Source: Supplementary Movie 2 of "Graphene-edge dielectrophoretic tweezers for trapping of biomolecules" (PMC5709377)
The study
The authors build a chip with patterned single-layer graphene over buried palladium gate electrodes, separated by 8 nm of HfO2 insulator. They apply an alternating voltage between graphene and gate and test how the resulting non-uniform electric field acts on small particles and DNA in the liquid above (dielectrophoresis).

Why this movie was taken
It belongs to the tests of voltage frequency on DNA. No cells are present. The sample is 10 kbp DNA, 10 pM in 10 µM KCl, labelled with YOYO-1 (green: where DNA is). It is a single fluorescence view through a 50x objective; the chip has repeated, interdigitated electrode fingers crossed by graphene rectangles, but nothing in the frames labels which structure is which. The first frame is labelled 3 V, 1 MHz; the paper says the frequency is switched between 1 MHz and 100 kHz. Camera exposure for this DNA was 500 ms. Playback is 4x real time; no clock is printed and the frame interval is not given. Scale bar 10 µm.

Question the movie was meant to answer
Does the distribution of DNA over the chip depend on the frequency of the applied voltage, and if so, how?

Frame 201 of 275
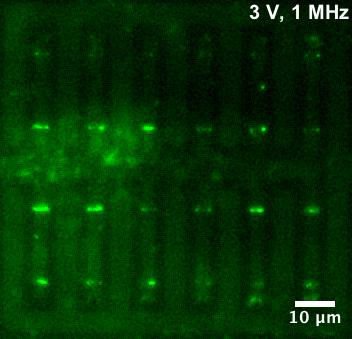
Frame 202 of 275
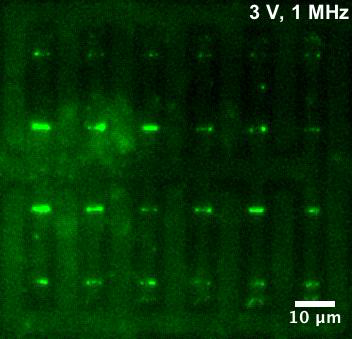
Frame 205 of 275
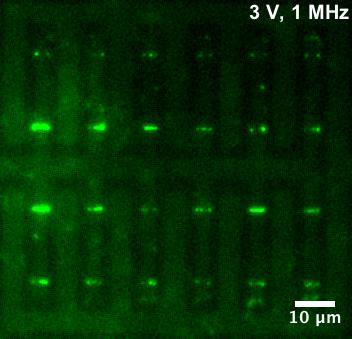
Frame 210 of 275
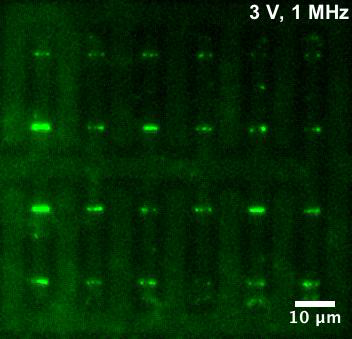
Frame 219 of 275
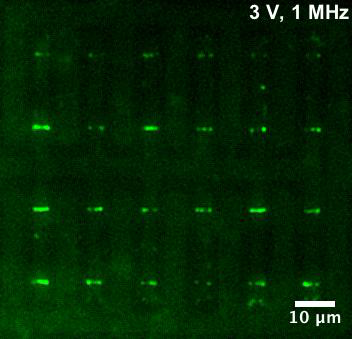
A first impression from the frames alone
A 100 kHz interval primes the edges for a transient overshoot at 1 MHz. Frames show total edge-held signal rising about a quarter above its pre-100 kHz level around frame 203, then relaxing below that level. Inference: low-frequency flow gathers DNA from a larger volume and the 1 MHz field captures part of it, so alternating frequencies could work as a concentrate-then-trap pump. The later decline suggests that the edges cannot retain the whole load once nearby supply falls. Overlying haze and signal saturation may bias the size of the peak.

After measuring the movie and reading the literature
Brief DNA surplus at edges after frequency switch
When the voltage went back to 1 MHz after a spell at 100 kHz, the graphene edges together briefly held about a fifth more DNA fluorescence than before (17 of 24 sites rose), but this was one cycle without a control, and the later fall coincides with a sudden narrowing of every bright line that may be a refocus.

What is missing comes first: one switch was filmed, with no continuous 1 MHz arm, no voltage-off arm and no second cycle. Nothing here can show that the 100 kHz interval causes a net benefit.

A brief surplus is nevertheless visible. The 24 edge sites together held 185k units before the 100 kHz interval, 111k at its end, 228k two frames after the return to 1 MHz, and 237k at most. The excess is about 22%, with a 95% range over sites of 6-40%. It survives twelve choices of box and background, boxes between sites show nothing comparable, and saturation lowers it; never-saturated sites rise 7-18%.

It is not a property of all edges. Seventeen of 24 sites rose over frames 202-212, and four fell clearly. Without the three largest gainers the excess is 8-12%. Most of the summed gain lies in the three left columns, beside the DNA cloud, but left and right do not differ significantly, and the correlation with nearby haze is modest. Capture of DNA gathered close by is therefore the likeliest source, not a proven one; the flow itself is the authors' explanation and was not measured.

The decline is unsafe. Signal stays high to frame 212, then falls as all 24 lines narrow, from about 5.8 to 4.4 pixels within two frames; 21 of 24 sites lose signal. Refocusing would explain the common narrowing. Against it, the chip pattern in the clearer right half does not sharpen consistently, and blurring in the image plane cannot raise the earlier sum. Real release or compaction of DNA remains about as likely. The sum then returns to its earlier level at frames 241-250 and drops abruptly at 252, cause unknown. At the end only 13 of 24 sites are below their earlier level. 'Edges cannot retain the load' is not supported.

Continued loading is also open: extrapolating the first 1 MHz interval gives 210k-266k at frame 204, bracketing the peak. The bead movie, released at 10 MHz, does not overshoot, but is no matched control.

The paper reports the reversible switching with three stills in Fig. 5b and no time course. Flow bringing particles and dielectrophoresis holding them is already demonstrated, with controls, using simultaneous signals (PMC6175930). What remains is a sequential variant seen once. Repeated cycles at fixed focus beside a continuous 1 MHz arm would decide it.

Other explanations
1. Focus change explains much of the fall. For: 24 of 24 lines narrow at the main drop and stay narrow; a whole-width chip index sharpens (0.096 to 0.162); the speck at (235,38) loses 44% in a wide aperture. Against: chip sharpness in the haze-poor right half shows no consistent step (0.168 to 0.182, 0.157 to 0.234, 0.185 to 0.145), the speck at (87,263) does not fall, and in-plane blur lowers the sum only about 5%, so blur alone cannot make the earlier sum higher. About 45%. It also touches the peak: near lines were 5.2 px wide before and 5.8-5.9 at the peak, far lines 5.5 and 5.5-5.7. In-plane blur would lower the peak, but added out-of-plane light could raise it.
2. Real release, compaction or loss as supply thins. For: background falls 44 to 36 over 202-215. Against: edge level is flat to 212 meanwhile, and recovers to 1.00 while background keeps falling. About 40%; bleaching may add.
3. Continued loading, no priming. For: pre-level still rising; extrapolations to frame 204 are 210k-266k against a 229k peak. Against: edges had fallen to 111k and jump in two frames. Not excluded.
4. Haze counted as edge signal: under 10% as main cause (dummy boxes).
5. Plume drifting in independent of frequency: the lower left is brighter from the start; about 15%.

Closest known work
Nearest, passages opened: PMC6175930. Low-frequency electroosmosis brings distant particles and high-frequency dielectrophoresis holds them; superimposed signals captured more virus and protein than either alone. Same principle; differs in simultaneous signals, particles, ITO electrodes, and having controls. What is left as new is only the sequential order and the brief overshoot of DNA on graphene edges, seen once.
PMC4979641 (passages opened): DNA origami collects at edges at MHz; cites earlier DNA work where upper-kHz electroosmosis moved DNA away above the electrode. No overshoot in those passages.
PMC4327063 (passages opened): proposes electroosmosis to carry virus to a dielectrophoretic trap.
PMC12029287 (review, passages opened): AC electroosmosis can enhance trapping.
PMC12412179 and PMC11123134 (not opened; abstracts): MHz electroosmosis at nanostructures; theory of the combination.

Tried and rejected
Haze as source of the peak: not supported by dummy boxes and stricter background percentiles. Saturation: works against the peak. Drift (<=0.25 px) and duplicated frames: none. Global illumination change at 252: noise, field percentiles and speck (235,38) do not step; cause of that drop unknown. In-plane blur as cause of the higher sums: wrong direction, for later and for pre-switch frames. A claim that the gain belongs to the left columns: withdrawn, left versus right not significant. A firm claim of refocus: weakened by the haze-poor chip test. Automatic spots in Movie 1 included false ones; replaced by 28 fixed sites. Off-edge specks as brightness standards: too variable.

